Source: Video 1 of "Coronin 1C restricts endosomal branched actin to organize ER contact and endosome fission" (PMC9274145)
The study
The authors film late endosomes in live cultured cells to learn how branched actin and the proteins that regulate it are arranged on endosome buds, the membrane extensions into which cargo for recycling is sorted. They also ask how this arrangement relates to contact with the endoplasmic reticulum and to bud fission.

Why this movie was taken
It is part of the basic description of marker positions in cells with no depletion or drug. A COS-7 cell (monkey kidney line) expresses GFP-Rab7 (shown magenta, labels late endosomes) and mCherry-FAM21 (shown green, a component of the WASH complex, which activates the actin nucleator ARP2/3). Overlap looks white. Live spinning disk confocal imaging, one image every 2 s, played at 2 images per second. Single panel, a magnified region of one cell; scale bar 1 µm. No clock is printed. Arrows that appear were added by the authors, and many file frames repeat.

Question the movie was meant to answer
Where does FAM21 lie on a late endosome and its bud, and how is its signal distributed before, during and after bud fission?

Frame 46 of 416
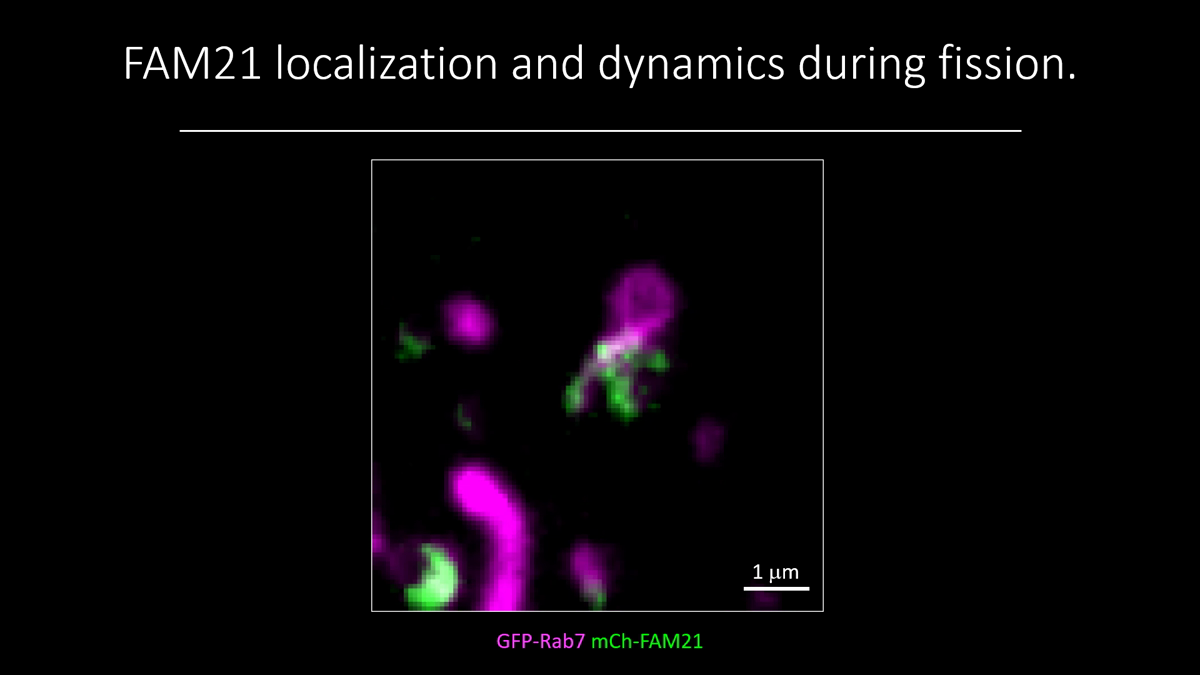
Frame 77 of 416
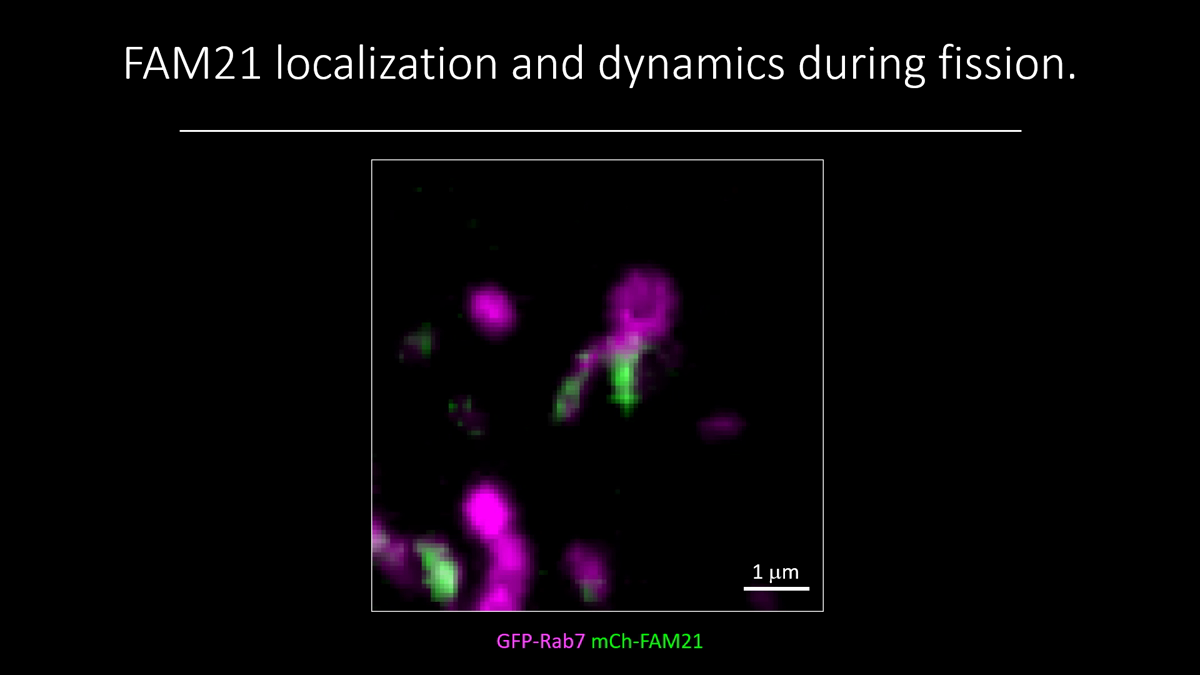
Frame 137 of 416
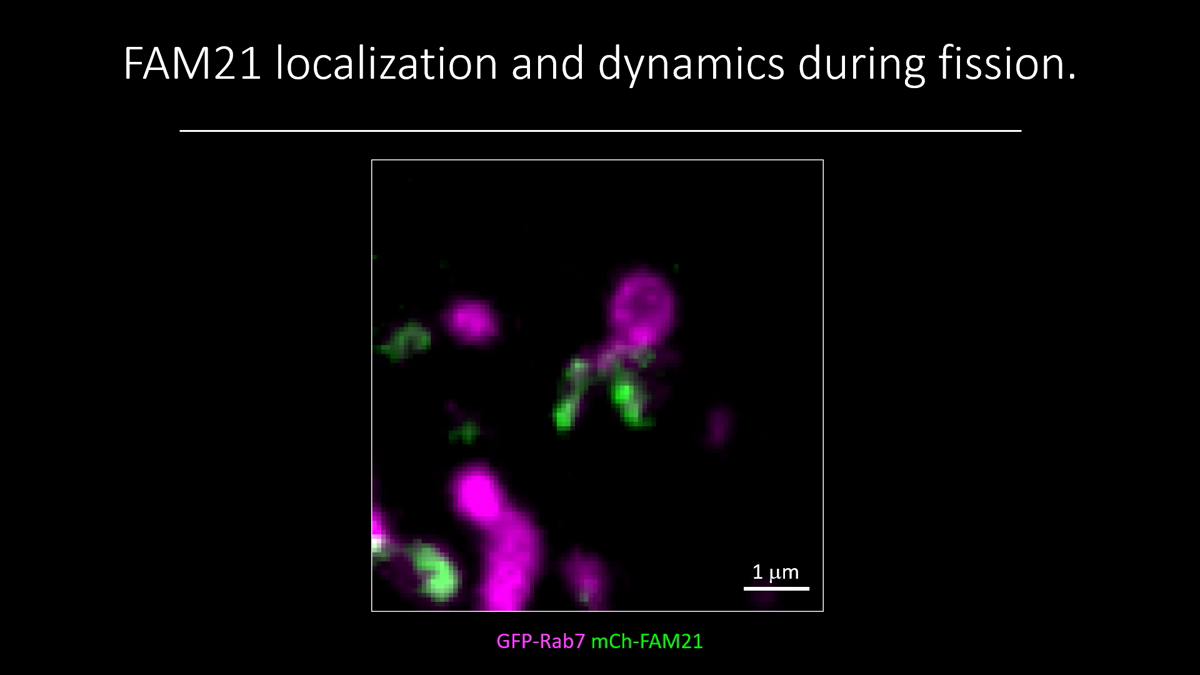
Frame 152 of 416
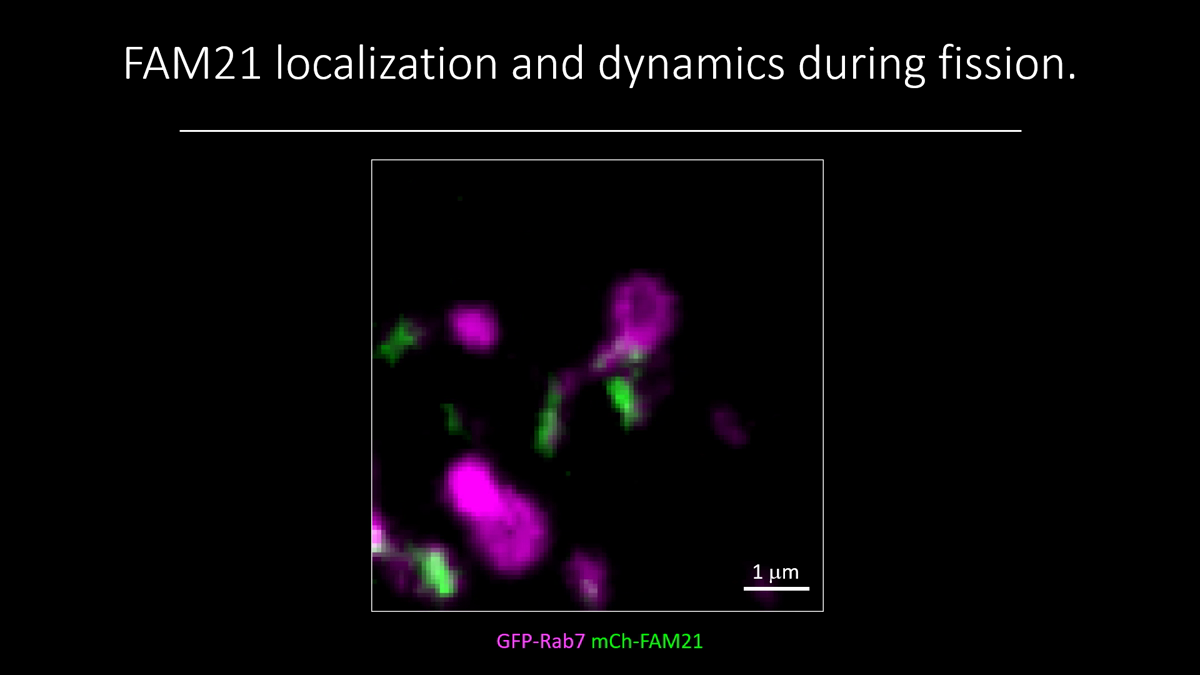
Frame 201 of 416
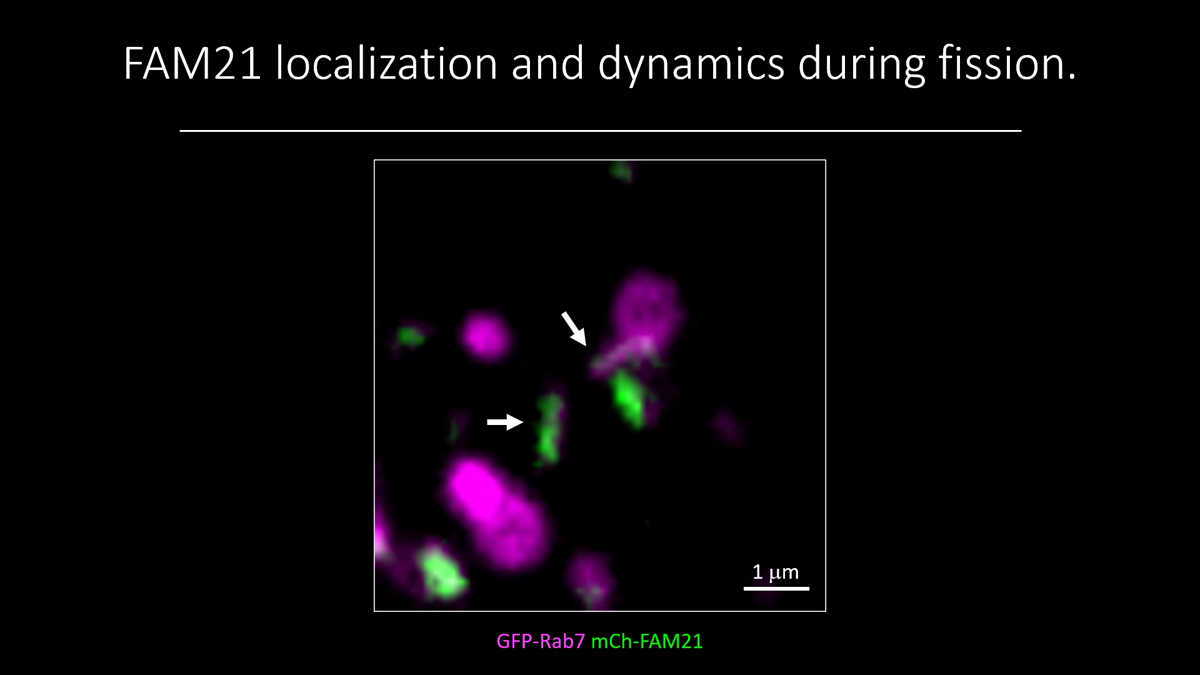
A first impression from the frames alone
FAM21 clears from the neck before the membrane breaks, leaving a Rab7-bearing bridge between two FAM21 pools. In the frames, FAM21 fills the stalk almost evenly shortly before fission. It then fades near the bend (137) and is undetectable over about half a micron at 152, while Rab7 still traces the tube. The break at 201 falls in that stretch. From other work, WASH drives branched actin that can stabilize or tension tubules. Inference: local WASH loss may be a step that permits fission, or stretching may simply dilute FAM21. FAM21 falling more than Rab7 at 137, before the clear lengthening, argues mildly against pure dilution. FAM21 in the stalk also fell at 77 without fission, so clearing alone is not sufficient.

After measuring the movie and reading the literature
Thin endosome link without FAM21 just before separation
In one filmed event, two seconds before a bud is seen apart from its endosome, a thin membrane link still joins them but shows no FAM21; the tube lengthens abruptly at the same moment, so stretching is the simplest but untested explanation.

Late endosomes sort recycling cargo into buds that are cut off. FAM21 marks the WASH complex on those buds. Does it leave the cut site before the membrane parts? The decisive tests (inert membrane marker, raw black level, many fast recordings) cannot be run here, and the tests that could be run give a mixed answer.

What is seen is one event. In 1 of 11 images before separation, two seconds before the bud is seen apart, a thin Rab7 link still joins it to its endosome and FAM21 is at display zero for about 0.4 um. Rab7 never falls below about 37 of 255. The ten earlier images have no such gap.

The claimed lead-up is not supported. The lowest neck FAM21/Rab7 ratio wanders (0.57, 0.28, 0.47, 0.45, 0.66, 0.36 from -14 to -4 s), and at -4 s the bend is FAM21-bright.

The gap appears as the path lengthens from 1.62 to about 2.07 um. The distal FAM21 stretch stays 1.08 um long, the base stretch grows by 0.17 um, and the empty core is 0.32 um. Stretching of a FAM21-poor piece, helped by clipping, is the simplest inference. Against it, distal FAM21 falls 27%, earlier domain boundaries are unstable, and earlier length steps do not predict FAM21 steps. I give it about one half. An already severed tube blurred by optics, and selective FAM21 loss, remain open. FAM21 on the endosome and on a neighbouring object is also 16-20% dimmer in that image.

A neighbouring bud that did not break dims at its neck at -4 and -2 s but shows no complete gap in the part that could be traced. The three other movies opened carry no FAM21. In Fig. 5B, another condition, pre-fission FAM21 looks interrupted in one of three stills and not evidently in two.

The paper says FAM21 lines the bud and splits upon fission. Its Fission panel is, by eye, this very image at harder contrast, so the authors call it fission rather than a bridge. Its Fig. 6 model draws WASH along the bud just before fission. Derivery 2012 discusses WASH domains and line tension in scission. What is left as new is small: in one event the image labelled fission still has a continuous Rab7 link.

Verdict: a real gap in one image, an unsupported gradual fade, and an untested cause.

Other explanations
1. Selective FAM21 loss before scission. For: FAM21 falls >99% while Rab7 falls 57% in the minimum window; distal FAM21 also falls 27%, so it is not simply relocated distally. Against: no gradual lead-up; -12 s was lower than -4 s without a break; one image; clipping. About 0.2.
2. Already severed at -2 s, with the Rab7 link being blur or a trailing remnant. For: the authors use what looks like this same image as Fission, and there the link looks broken near the stub. Against: Rab7 is continuous in the movie (minimum about 37/255), but near the resolution limit. About 0.25.
3. Channel delay or misregistration. Methods list one camera, so sequential channels are likely (inference). Best shift on the left bud is (0,-6) px at -2 s, against (4,-4) and (6,-6) at -4 and -6 s: no special lag. About 0.03 as sole cause.
4. Focus or exposure dip of about 16-20%: contributes, too small alone. About 0.02.

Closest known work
PMC9274145 (opened: passages and figures above), nearest. Same: this event; FAM21 along bud then on both daughters; the gap pictured in the Fission panel; fission proposed in an actin-free zone. Left as new: only that in the movie this image still has a continuous Rab7 link, 1 of 1 event, and that no time course of neck FAM21 was found in the text and figures read.
PMC3380866, Derivery 2012 (opened: passages). Same: WASH forms discrete domains and exchanges with cytosol; line tension at domain edges proposed to aid scission. Differs: scission discussed, no neck clearing or Rab7 bridge in the passages read.
PMC5412567, Allison 2017 (not opened; search text only): tubule fission at ER contacts via spastin/IST1.
Hoyer 2018: cited in the source, not returned by the searches, unread.

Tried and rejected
Steady FAM21 decline: rejected, the ratio fluctuates. Fading at the bend at 137: rejected, the bend is bright. Channel lag: no change in offset. Whole-field dimming as sole cause: too small. Conserved distal FAM21: not supported, integral down 27%. Tight coupling of length steps to FAM21 steps: not supported. Non-fissioning second bud, traced from -22 to 2 s: ratio dips to 0.31 at -4 s, lowest FAM21 22 at -2 s, no <5 run. From 4 s on the endosome had drifted and the fixed base point fell increasingly on the vacuole (Rab7 mostly 170-220), so those values, including apparent gaps at 16-18 s, were discarded. Reference sums in checks used wrong coordinates and were redone in a check.

